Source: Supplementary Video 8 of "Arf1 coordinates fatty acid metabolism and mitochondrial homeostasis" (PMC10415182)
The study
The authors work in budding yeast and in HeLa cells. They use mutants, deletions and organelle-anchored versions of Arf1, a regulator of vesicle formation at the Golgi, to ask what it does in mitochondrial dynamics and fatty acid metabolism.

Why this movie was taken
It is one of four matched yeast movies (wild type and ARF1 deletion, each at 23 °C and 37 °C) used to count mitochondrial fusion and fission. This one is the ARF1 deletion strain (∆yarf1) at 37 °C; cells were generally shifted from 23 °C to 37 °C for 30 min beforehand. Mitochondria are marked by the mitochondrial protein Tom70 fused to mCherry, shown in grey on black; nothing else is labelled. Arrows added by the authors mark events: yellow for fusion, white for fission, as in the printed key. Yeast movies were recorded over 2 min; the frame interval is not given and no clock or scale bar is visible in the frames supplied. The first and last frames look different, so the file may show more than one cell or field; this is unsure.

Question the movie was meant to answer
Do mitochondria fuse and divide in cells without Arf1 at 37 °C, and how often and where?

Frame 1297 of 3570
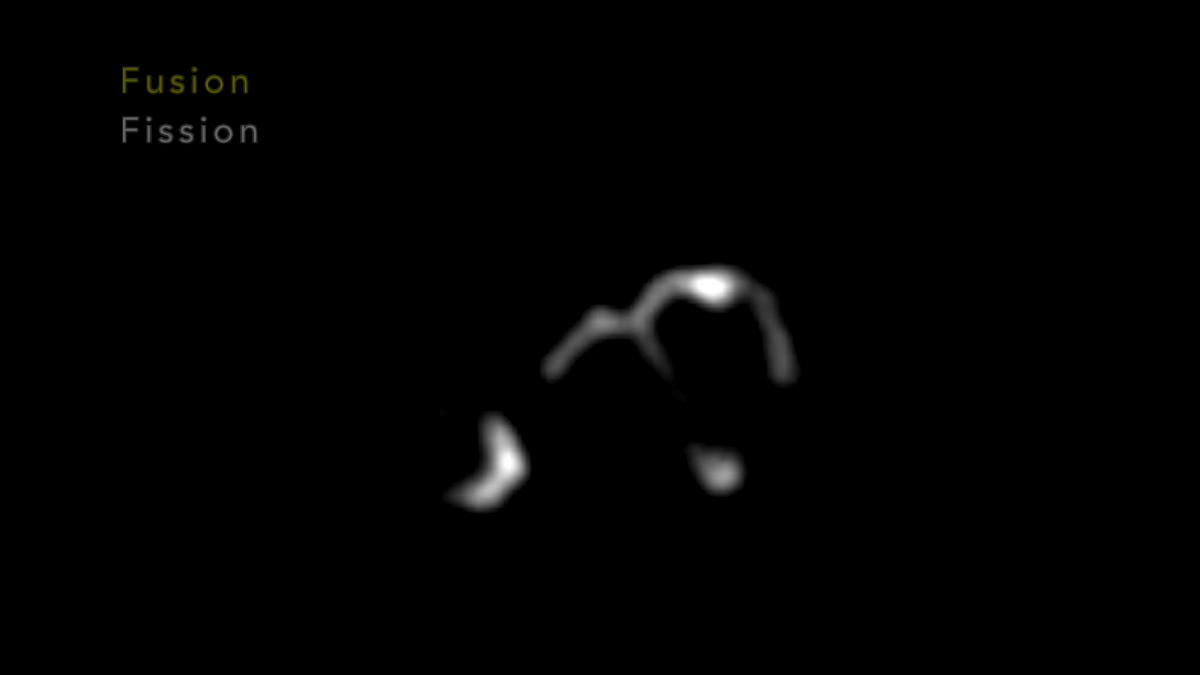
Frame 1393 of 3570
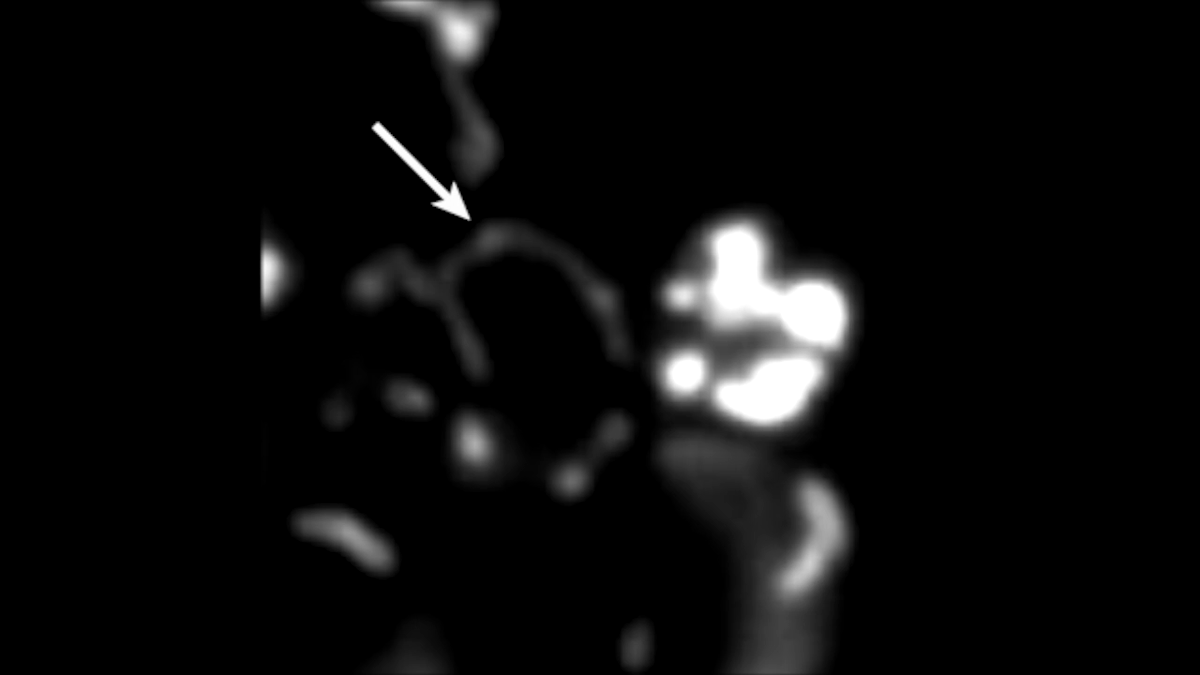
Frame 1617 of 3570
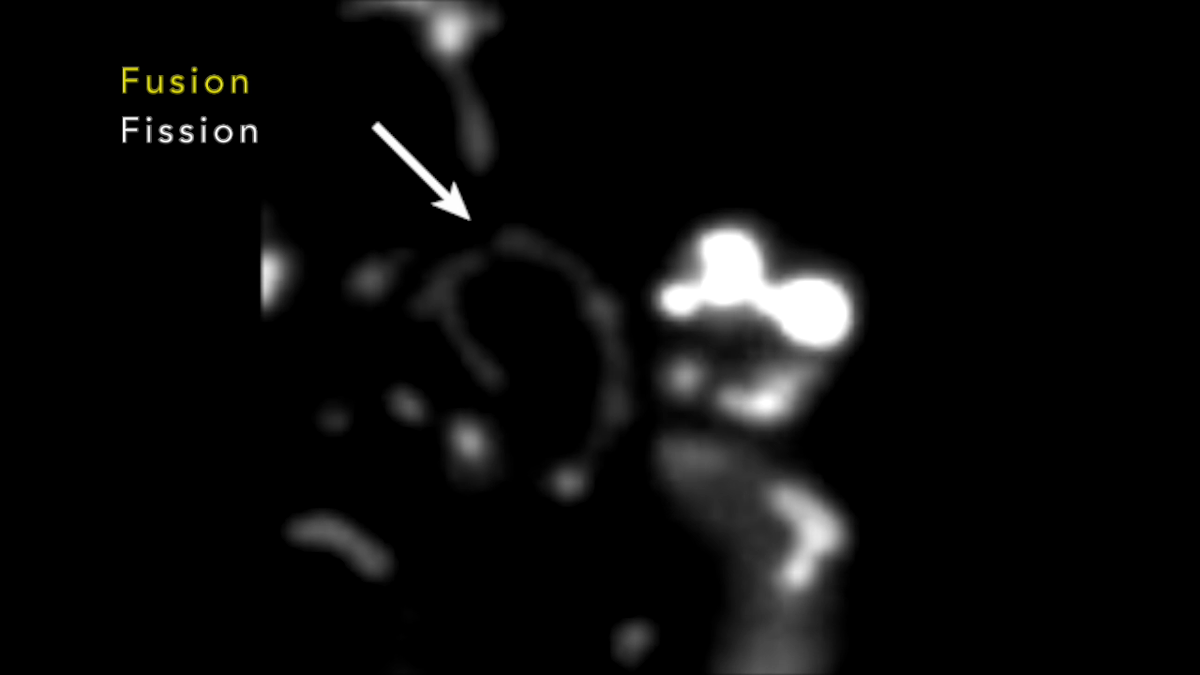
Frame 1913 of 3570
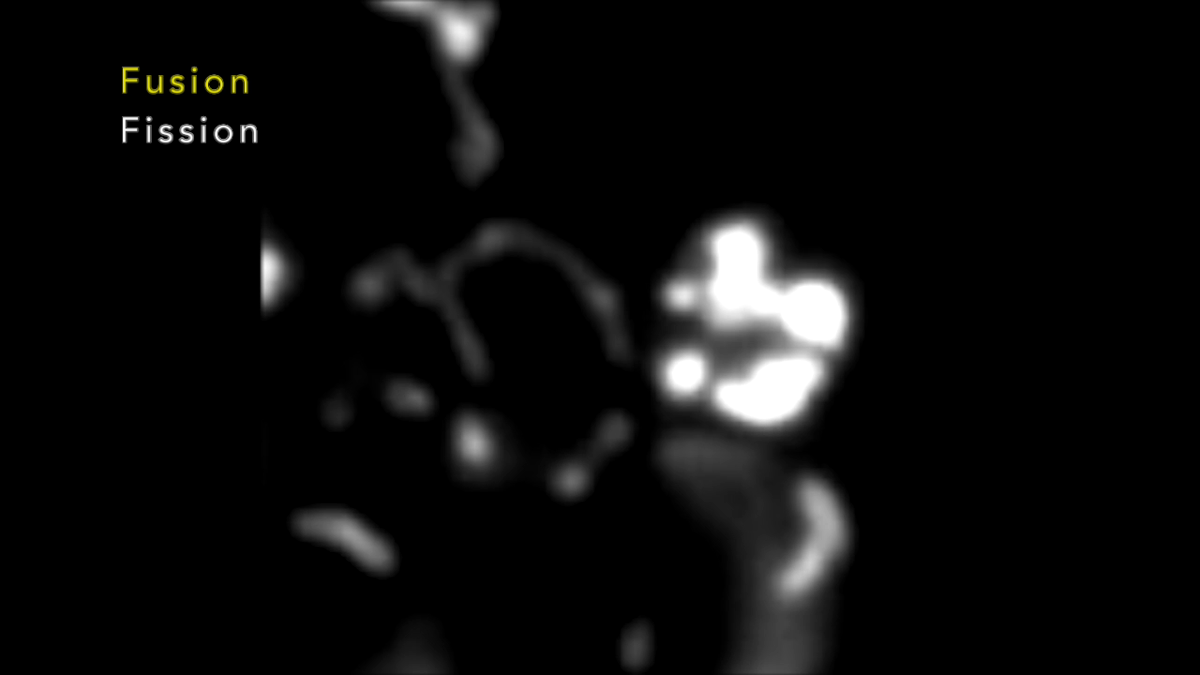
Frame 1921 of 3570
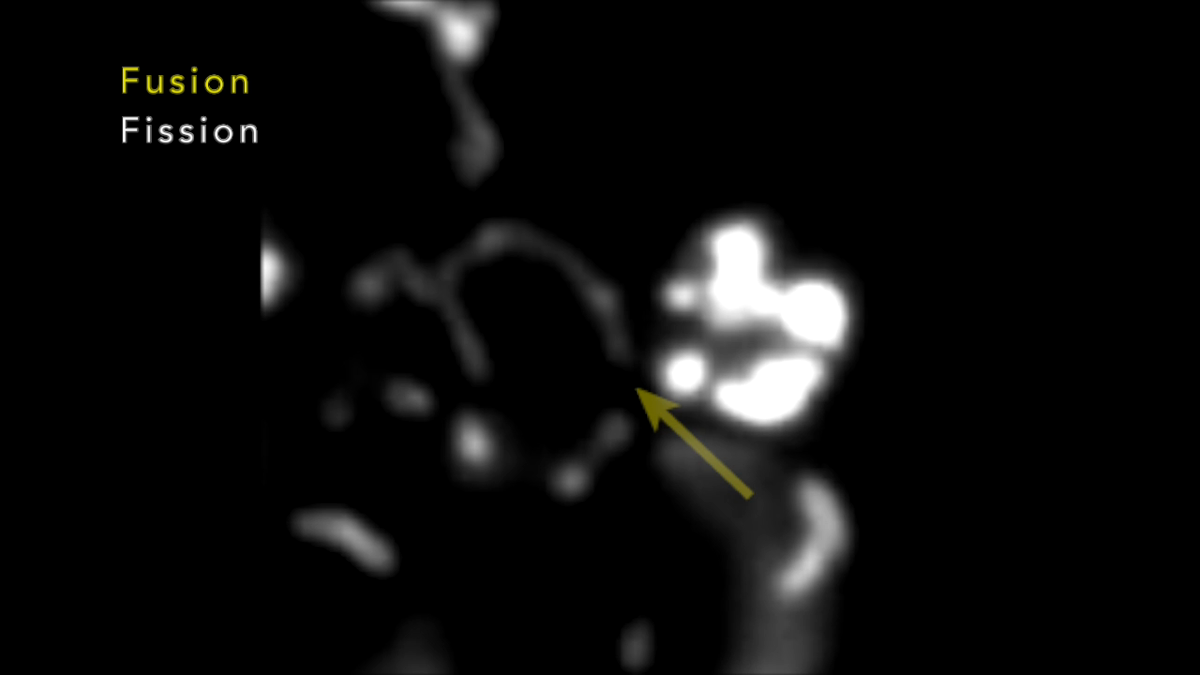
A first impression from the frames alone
The arch breaks at its crest about one to three recorded images after its far arm joins a new partner. Seen: at 1583 the crest is continuous and the far arm is free. By 1617 the arm is continuous with the two-lobed mitochondrion and the crest is thinning. By 1677 the crest is open and the new join holds. The replay is the same data, not a repeat. Known: fusion and Dnm1 fission are separate machineries, balanced over the whole network. Inferred: a new join that adds tension could promote scission at the thinnest point of the same tubule, keeping local connectivity constant. Coincidence, or constriction already under way, remains possible with one pair.

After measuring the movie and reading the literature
A mitochondrial arch breaks while gaining a partner
In one yeast cell lacking Arf1, a curved mitochondrion joined a neighbour at one end in the same recorded image in which its other side began to thin, and that side parted one to three images later; this movie cannot show whether the join caused the break.

What could not be tested comes first. These movies carry one outer-membrane marker, apparently in one plane or projection, with no fission or fusion protein. They cannot show that membranes truly fused or divided, or that one event caused the other. No test over many cells against shuffled times was possible.

Yeast mitochondria are tubes under the cell surface that join and part. The first reader saw an arched tube in an Arf1-deletion cell join a neighbour and then break at its crest, and suggested that the join pulled it apart.

The timing is real, in one cell. There are about 61 recorded images, near 2 s each if they span 2 min; the second showing is the same data. The gap at the arm closes at image 24. The crest, 30 +/- 4.7 before, is 19 in that image, then 9, 2 and 0. A true gap exists one image after the join. Four unlinked mitochondria show no step then, although brightness drifts slowly through the clip.

The proposed cause is not established. The break site was usually a bright knot rather than the thinnest point, and the arch and partner were already moving together before contact. In one of three close pairs, wild type at 37 °C, the tail thins while the tip is still free; that fixed-path reading may include some sideways movement.

Other measurements go against my reading. Opening is complete with or after the join in all three pairs. In the wild-type 23 °C pair the right notch had part-filled before the left side thinned, so the order is unclear. In a fourth, ambiguous clip the join comes before the lasting break. The knot had also faded once, at image 16, without breaking.

Such pairs appear in 3 of 7 clips followed closely; three show none and one is ambiguous. Chance gives two images or fewer 8% of the time, but clips were chosen by the authors for events and pairs by me. I favour one movement that both docks one end and draws out the crest (40%), over chance (25%), tilt (20%) and join-triggered scission (15%).

The paper marks the two events and plots counts; passages read do not treat their order. Paired events on one mitochondrion are known in mammalian cells. What remains is a small yeast example on a faster clock, found with and without Arf1. Fast z-stacks with Dnm1 and a matrix marker, scored against shuffled times, would decide it.

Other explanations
1. Chance, about 25%. Two random events in 61 images fall within 2 images 8% of the time and within 3 images 11%. The authors chose clips with events and I chose pairs by eye, so 3 of 7 clips is not a test.
2. Tilt or slow focus change through one plane, about 20%. For: Methods say only 'sequential image acquisition'; brightness drifts through the clip; crest signal declines later (images 32-35); in WT 23 C clip 1 a left tail brightens as the arc opens. Against: both ends are still about 34-42 just after opening, the ends separate sideways, and the unlinked objects show no step.
3. Join-triggered scission by tension, about 15%. For: opening with or after the join in 3 of 3 pairs; bead displacement after the break (one event, 8-15 px, later reversed); the order in main clip 3. Against: thinning before the join in 1 of 3; the break site was usually bright rather than thinnest; 3 of 7 clips show events without a prompt partner event, and they carry no tension measure.
4. The crest was two overlapping ends, never one tube: included in the leading account and not separable here (bright knot and step).

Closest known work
Nearest: PMC3359327 (opened by passages). HeLa and MEF cells; fusion-then-fission and fission-then-fusion on the same mitochondrion are common, and 'kiss and run' (fusion triggers fission) is cited as earlier work; simulated random events give similar frequencies. Same: paired events on one organelle. Different: mammalian cells, 15-20 s sampling; no opposite-end timing in the passages read. Left as new: a yeast example at about 2 s sampling with break and join at different points of one tube.
PMC3986258 (opened by passages): shape predicts the next event; no seconds-scale pairing in the passages read.
PMC10998583 (opened by passages): tensile force drives thin-tail fission in mammalian cells; the force is imposed or from movement, not from a fusion.
PMC10703421 (opened by passages): yeast fission sites not different from uniform along wild-type tubules; no pairing in the passages read.
PMC5679753 (abstract only): mechanical force induces fission.

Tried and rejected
Replay as a repeat: rejected. Shortest-path tracing: dropped because paths detoured around gaps; replaced by fixed-arc kymographs. Field-wide focus step: not found at the event, but slow drift is present. My first reading that both wild-type pairs thin before joining: withdrawn for WT 23 C clip 1, because its notch part-filled first. Two of the six regions I first called unlinked (leftbit, inner) adjoin or belong to the arch and no longer count. Main clip 3 as a fourth pair: left ambiguous. Two badly cropped strips were redone.

